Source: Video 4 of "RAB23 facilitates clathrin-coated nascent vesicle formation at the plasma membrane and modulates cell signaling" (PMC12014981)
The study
The authors ask whether and where RAB23 acts in endocytosis, the uptake of material from the cell surface in vesicles. They compare primary cells from the skull vault (calvaria) of wild-type and Rab23-/- mouse embryos (E15.5), using fluorescent transferrin, a standard cargo taken up by the clathrin route.

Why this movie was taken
It follows transferrin in the peripheral zone of living Rab23-/- cells; a companion movie shows wild-type cells. Cells were serum-starved for 1 h, given Alexa 594 transferrin for 5 min, washed, then filmed by confocal microscopy (63x oil objective) for 5 min at a stated 1-s interval, so about 5 to 10 min after transferrin was added. White dots on black are transferrin. The images were segmented, with a membrane dye used to mark the cell edge, so only a peripheral band is shown; the black interior is masked out, not empty. Single panel; no clock, label or scale bar in the frames seen. Many of the file's 300 frames are repeats (about 82 distinct).

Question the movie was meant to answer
What happens to the transferrin signal at the periphery of cells lacking RAB23 over these minutes?

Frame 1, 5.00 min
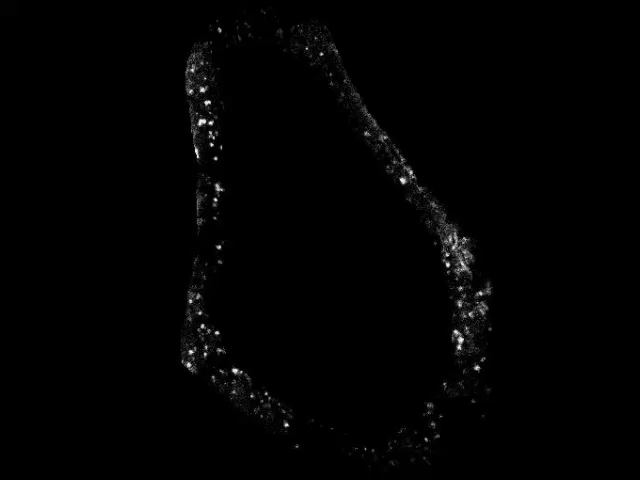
This calvarial cell, which lacks RAB23, is caught partway through importing transferrin, with cargo already gathered in many separate spots along its margin. In mammalian cells generally, iron-loaded transferrin binds its receptor, clathrin and its adaptors bend the membrane into a pit, and dynamin cuts the vesicle free. Vesicles fuse with early endosomes within minutes; acid there releases the iron, and the receptor carries the iron-free transferrin back to the surface, either directly or through a recycling compartment near the nucleus.

Serum starvation cleared competing unlabelled transferrin, and the 5-min pulse and wash should have loaded a roughly synchronous cohort. Peripheral signal can now fall by inward transport or recycling, and persist if either stalls; the movie asks which outcome prevails without RAB23.

The brightest spots, several along the inner side of the band, are probably early endosomes that have pooled many vesicles, since one coated vesicle carries little dye. The fainter grains and haze could be surface receptors, pits or small vesicles. Cargo is uneven: one flank has a dense, streaky patch, perhaps folded or ruffled membrane, while other stretches are sparse. Some uptake therefore probably proceeds without RAB23, but one frame gives no rate, and the masked interior hides cargo already delivered there.

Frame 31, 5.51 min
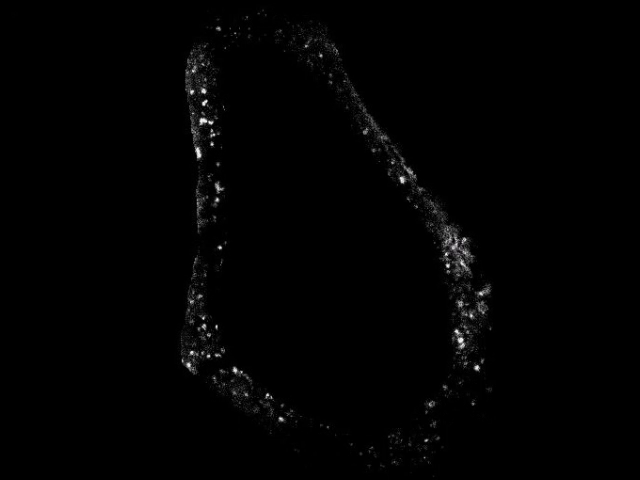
Most of the transferrin-carrying compartments hold their place over this half minute. The brightest spots on both flanks stay recognisable, with only small shifts, and none makes a long run. This supports reading them as endosomes: a lone coated vesicle would more likely uncoat, fuse or leave within this time. In other cells, early endosomes jostle in the cortical actin or pause between short motor-driven trips on microtubules, and that probably applies here.

A few are mobile. Near the pointed corner, a close pair of spots turns relative to each other and lines up with its neighbours. Along the adjoining margin, one bright endosome stays put at first, then creeps slightly inward. Another spot shrinks to a sliver at the band's inner limit; it may be slipping under the mask rather than losing cargo.

The peripheral load shows no clear net loss. Without wild-type cells, this slowness cannot be attributed to missing RAB23.

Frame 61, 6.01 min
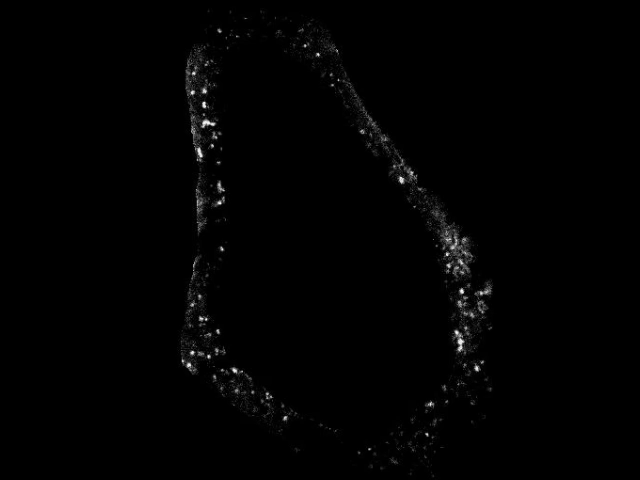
The mutant cell's endosomes are now mostly rearranging locally, with only slight inward movement. Along the long straight flank, the brightest compartments and the rod-like one at the margin persist, while two neighbours that had a narrow gap between them become nearly continuous. Farther along, a cluster by the masked interior stretches toward the spot next to it. In other cells, early endosomes tether, fuse and extend recycling tubules. Either fusion or tubulation would fit, but so would two separate endosomes too close to resolve.

Nearly all the compartments on this flank, from the rod at the margin to the innermost spots, edge inward together, most by a small part of their own width. A shared step suggests slow flow or contraction of the cell cortex more than separate motor pulls. One endosome on the opposite flank also moves inward, so simple whole-cell drift is unlikely. Above the pointed corner, the spot that had been a sliver at the band's inner limit is whole again within a few seconds, so it had been cut off by the mask and had not lost cargo. Below the dense patch, another spot becomes distinct, through cargo delivery or movement into focus.

Some fainter grains fade, yet the bright peripheral load persists. Endosome movement therefore continues without RAB23, with no sign of rapid clearance.

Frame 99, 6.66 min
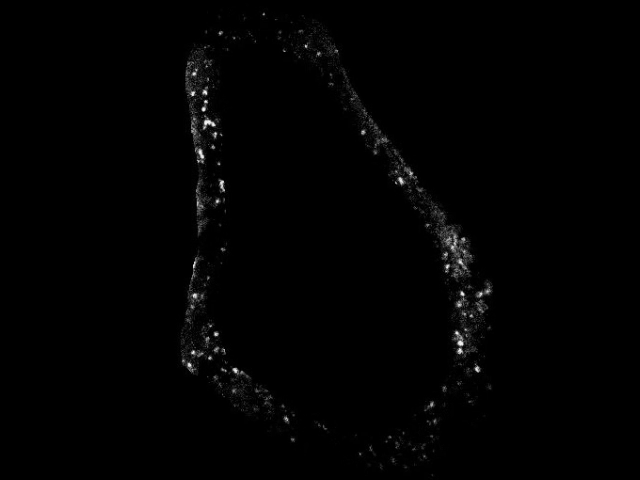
A transferrin-carrying compartment in the mutant cell has made a short directed run, the clearest so far. Just above the pointed corner, one of a close pair leaves its partner just after 6.0 min and travels along the margin, away from the corner, covering about three of its own widths in 10 to 15 s and reaching two dimmer spots by about 6.2 min. The group then tightens into one dominant, brighter spot that has stayed put since about 6.4 min. A quick run followed by arrest suggests motor transport on a microtubule ending in docking, and probably homotypic fusion, which in other cells depends on RAB5 and its tethers. Close overlap or a focus shift could look similar. The run follows the margin, so it does not deliver cargo inward.

The partner left behind persists for a while, then fades or moves away. On the long straight flank, one elongated compartment resolves into two from about 6.5 min, by fission or by separation of neighbours. Some fainter spots dim, notably along the margin beyond the corner, while most bright endosomes remain. Loss of RAB23 therefore does not abolish local transport, and peripheral clearance is still modest.

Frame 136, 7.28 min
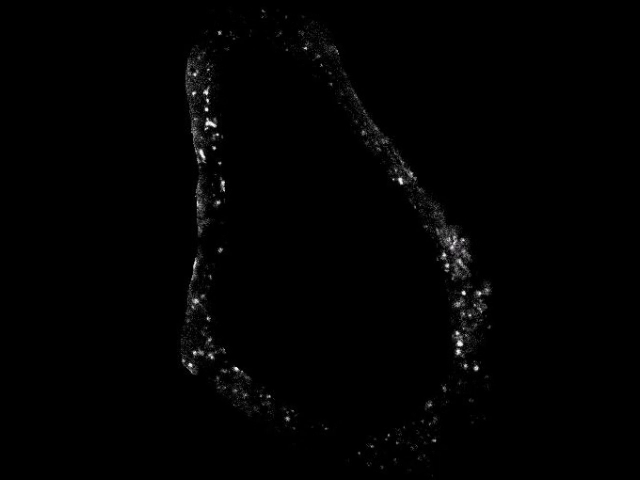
Transferrin can leave the visible periphery of this mutant cell within seconds, although most of the load stays. Just above the pointed corner, a bright endosome beside the masked interior holds nearly still for about 20 s, then shrinks to a sliver and is gone by 7.18 min. That fits a slip inward past the mask better than recycling, although a change of focus could contribute.

The traffic isn't all inward. Higher on this flank, another endosome shifts slightly outward from the mask and becomes clearer, so crossing that boundary doesn't by itself mean delivery to the cell centre. Near the lost spot, a faint compartment brightens by 6.86 min and persists, having gained cargo or come into focus. Closer to the corner, two spots converge into one elongated structure, by docking, probably, or fusion.

On the opposite flank, one isolated endosome fades gradually, while the largest compartments on both flanks remain. Individual exits therefore occur without RAB23, but collective clearance stays slow here.

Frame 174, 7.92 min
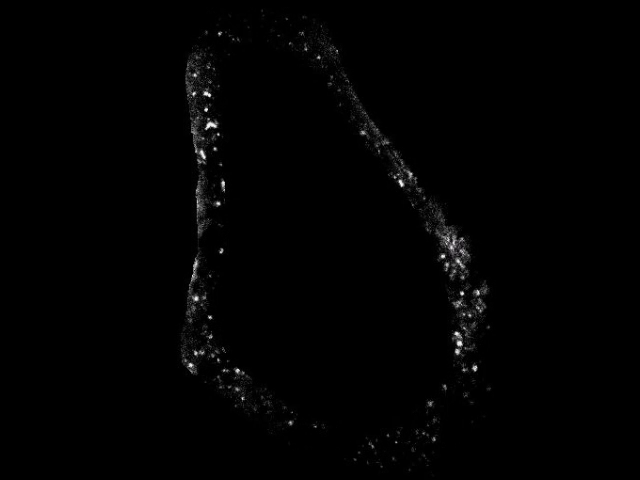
The mutant cell hands an endosome from one neighbour to another, while most of its transferrin stays near the surface. On the long straight flank, the smaller half of the compartment that split earlier pulls away from its partner, crosses the gap by more than its own width, touches the next bright endosome at about 7.5 min and settles beside it as a side-by-side pair. The other half stays where it was, and the two members of the new pair remain distinguishable at times. Fission, a short transfer and docking would explain this order; full fusion is not shown. The branched compartment below persists.

On the margin beyond the pointed corner, one bright endosome moves slightly outward for about 10 to 15 s and then stops, dimming a little. That step and arrest fit a brief motor-driven or actin-limited movement, again not toward the cell centre. A nearby pair fades into the haze, through recycling, cargo dispersal or loss of focus.

Just inside the corner, the tight cluster loosens, and small spots appear in the gap toward the adjoining margin. This weakens the earlier suggestion of fusion here; transient docking or crowding is at least as likely. The large endosomes on the opposite flank remain too. Local remodelling therefore continues without RAB23, but net clearance stays slight.

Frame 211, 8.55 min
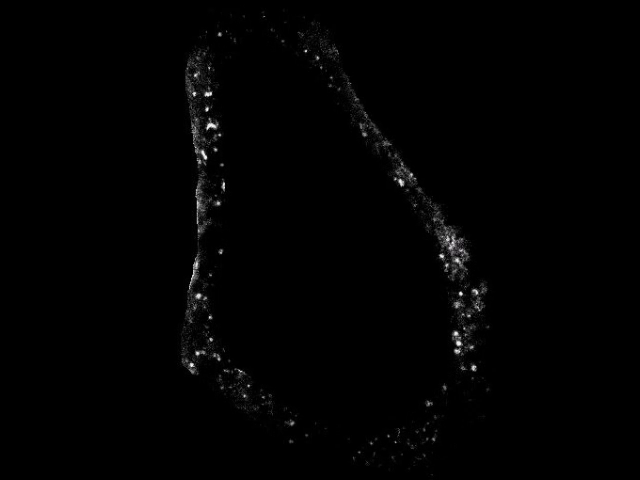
Transferrin still leaves the mutant cell's visible margin one endosome at a time. On the margin beyond the pointed corner, a bright endosome beside the masked interior stays put until 8.45 min, then is reduced to a thin sliver by 8.55 min. Losing its cargo that fast is unlikely. It has more likely slipped inward or out of focus, although a small change in the mask edge could also cut it off.

Nearby, another compartment creeps along the margin, away from the corner and slightly inward, covering about three of its own widths in some 40 s and passing a neighbour that barely moves. That relative movement rules out simple cell drift. Its slow, stepwise progress suggests short motor pulls limited by cortical actin or tethering, unlike the quick run near 6.1 min.

The branched and elongated compartments on the long straight flank change shape only slightly, but this flank's endosomes have together edged inward by about one endosome width since 5.00 min, and the rim of signal outside them has roughly doubled. Margin sliding into the fixed band as the flank shifts could explain both, without new cargo. The cluster on the opposite flank persists. Trafficking without RAB23 therefore remains active but local, with most of the bright load retained at the periphery.

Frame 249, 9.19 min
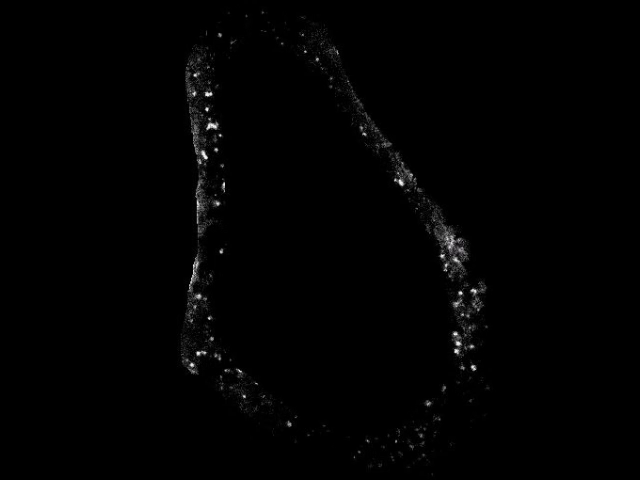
Most loaded endosomes in the mutant cell now hold both place and form, and the one that had been travelling comes to rest. On the margin beyond the pointed corner, the creeping compartment moves on past its slower neighbour, slightly inward, until about 8.9 min. It then stays at the masked interior and dims somewhat, probably because it is partly clipped there. Its long, slow approach ending in a stop at the band's limit is the best sign in this interval of cargo working toward the interior without RAB23, although most of its path followed the margin. Another faint spot nearby fades.

On the long straight flank, the branched compartment keeps its arched shape and the side-by-side pair stays together, so the contact made by the pair has lasted more than a minute. The shared inward movement of this flank has nearly stopped, and its outer rim is at its brightest. On the opposite flank, the dense patch continues to creep inward together with the cell margin beside it, as expected of slow retraction of that edge carrying its cargo along. The compartments below the patch, including the large one near the outer margin, keep their brightness. Nothing here looks like unloading.

Most of the bright load therefore still remains peripheral.

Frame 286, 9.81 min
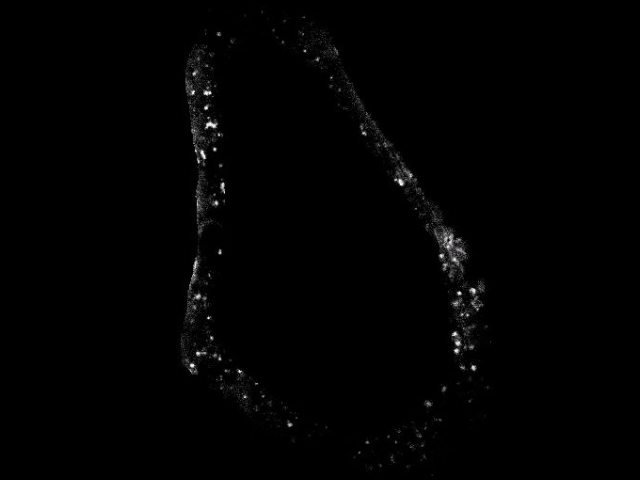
The mutant cell still holds most of its bright transferrin load at the periphery almost five minutes into filming, and its endosomes barely travel. On the long straight flank, the paired, branched and rod-like compartments all keep their forms and shift slightly outward together, partly undoing their earlier inward creep, while the bright endosomes on the opposite flank move only a little. That shared shift probably reflects local cytoplasm or cell-edge movement rather than independent motor transport. It also brings an endosome cut off by the mask further into view, so some apparent exits and entries at that boundary need not be trafficking. The outer rim of this flank dims over the same seconds, which supports reading its brightness as a matter of where the flank lies in the imaged band.

Peripheral signal falls by about 5% of its starting value in this interval, somewhat faster than before, and most of that loss is on the straight flank as it shifts. A change of position or focus could therefore account for much of it. Near and below the dense patch, the large outer compartment and the row of bright endosomes stay separate and keep their brightness, with no sign of fusion or unloading.

Persistent peripheral cargo is compatible with slow inward transport without RAB23, but showing a defect requires the wild-type comparison.

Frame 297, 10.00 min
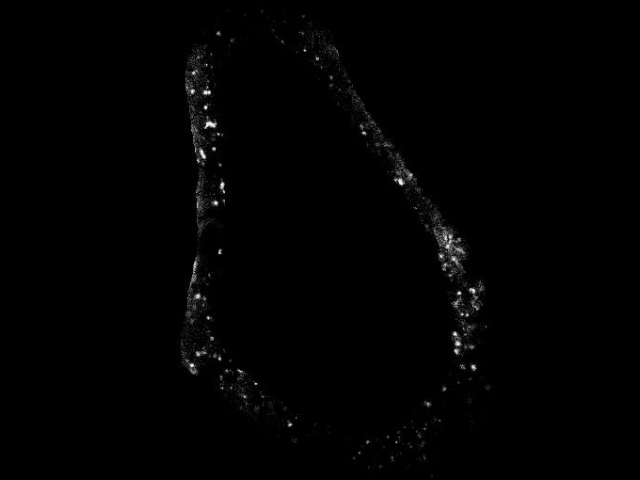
The mutant cell ends the recording about 10 min after transferrin was added with most of its bright load still at the periphery, and no endosome makes a directed run in these last 11 s. On the long straight flank, the paired, branched and rod-like compartments keep their forms and spacing while the flank shifts a little farther outward as a unit, as expected of endosomes tethered or paused in the cortex.

Below the dense patch, the row of bright endosomes remains as separate beads, and the compartment near the outer margin is unchanged, so neither fusion nor unloading is visible there.

Over the five minutes, endosomes lacking RAB23 made short runs, rearranged and occasionally left view, yet the peripheral signal fell only by about 16%. In the companion movie of a wild-type cell, it falls by about half and the dots change place much more, so little of the starting pattern survives. That contrast supports delayed clearance without RAB23. Slow inward transport could explain it, as could recycling or continued uptake that replenishes the margin. With one cell of each genotype, and with focus and bleaching not controlled, the comparison is suggestive rather than proof.

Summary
In mammalian cells generally, clathrin-coated vesicles carry receptor-bound transferrin into early endosomes, which send it inward or recycle it to the surface. This RAB23-deficient calvarial cell had already gathered cargo into bright peripheral compartments, probably early endosomes, by 5.00 min. Most of these moved only locally, consistent with tethering or pauses in the cortex. Between about 6.0 and 6.2 min one compartment made a 10 to 15 s run along the margin and stopped, probably by motor transport and docking. On the long straight flank, a compartment split near 6.5 min and its smaller half crossed to the next endosome by about 7.7 min, staying beside it as a pair to the end. Another compartment crept for about a minute along the margin beyond the pointed corner and stopped at the masked interior near 8.9 min. Individual spots left view by 7.18 and 8.55 min, through inward movement, a focus change or clipping by the mask. Slower movements were shared: the straight flank's endosomes edged inward by about one endosome width until about 9 min and then partly returned, while the dense patch opposite crept inward with its margin. At 10.00 min the paired, branched and rod-like compartments and the cluster opposite still held transferrin. Local traffic therefore continues without RAB23, with slow net clearance.

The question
Peripheral transferrin falls modestly and unevenly between about 5 and 10 min: total signal drops by about 16%, and some 21 of the 30 brightest spots' worth of signal peaks remain in that class. Comparing 5.00 with 10.00 min shows where: the margin beyond the pointed corner loses about 40% and the end of the cell above the straight flank about 30%, while the corner itself loses about 10%. The straight flank rises by about a quarter to 8.55 min and then falls back; without it, the rest of the periphery loses about 24%. In the companion movie of a wild-type cell, the signal falls by about 54% in the same time and almost none of the brightest spots remain. The contrast supports retention without RAB23. It is one cell of each genotype, and the movie doesn't show where lost cargo went: inward transport, recycling, focus change and bleaching all remain possible, and the mask hides the interior.

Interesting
1. The mutant's endosomes stay put as well as staying bright. Over about 30 s the local pattern of spots stays more alike here than in the wild-type cell (correlation about 0.8 against 0.5, after allowing for local drift). Early endosomes in other cells alternate rests with runs, and dynein drives nearly all long inward ones (PMC3167862), so fewer runs could cause the retention. Confidence is moderate for the pattern, since it compares two cells, and low for the cause. Test by tracking RAB5-marked endosomes in both genotypes and restoring RAB23.

2. Retention differs by region: the straight flank, dense patch and corner keep most signal, while the margin beyond the corner and the end of the cell above the straight flank lose more. Local actin, microtubules or membrane folding might set clearance, or these thin regions may leave focus first. Confidence is moderate for the pattern and low for the mechanism. Test by filming stacks with both filament systems labelled and perturbing each.

3. The outer rim of the straight flank more than doubles in brightness by about 8.8 min and then fades, closely following the flank's inward shift and return. Because the band's outer limit is fixed, margin sliding into it is the simplest reading; recycled or surface receptor with transferrin, or membrane-dye bleed-through, would be alternatives. Confidence is high for the pattern and moderate for the reading. Test with an unmasked recording, a dye-only control and an acid strip.

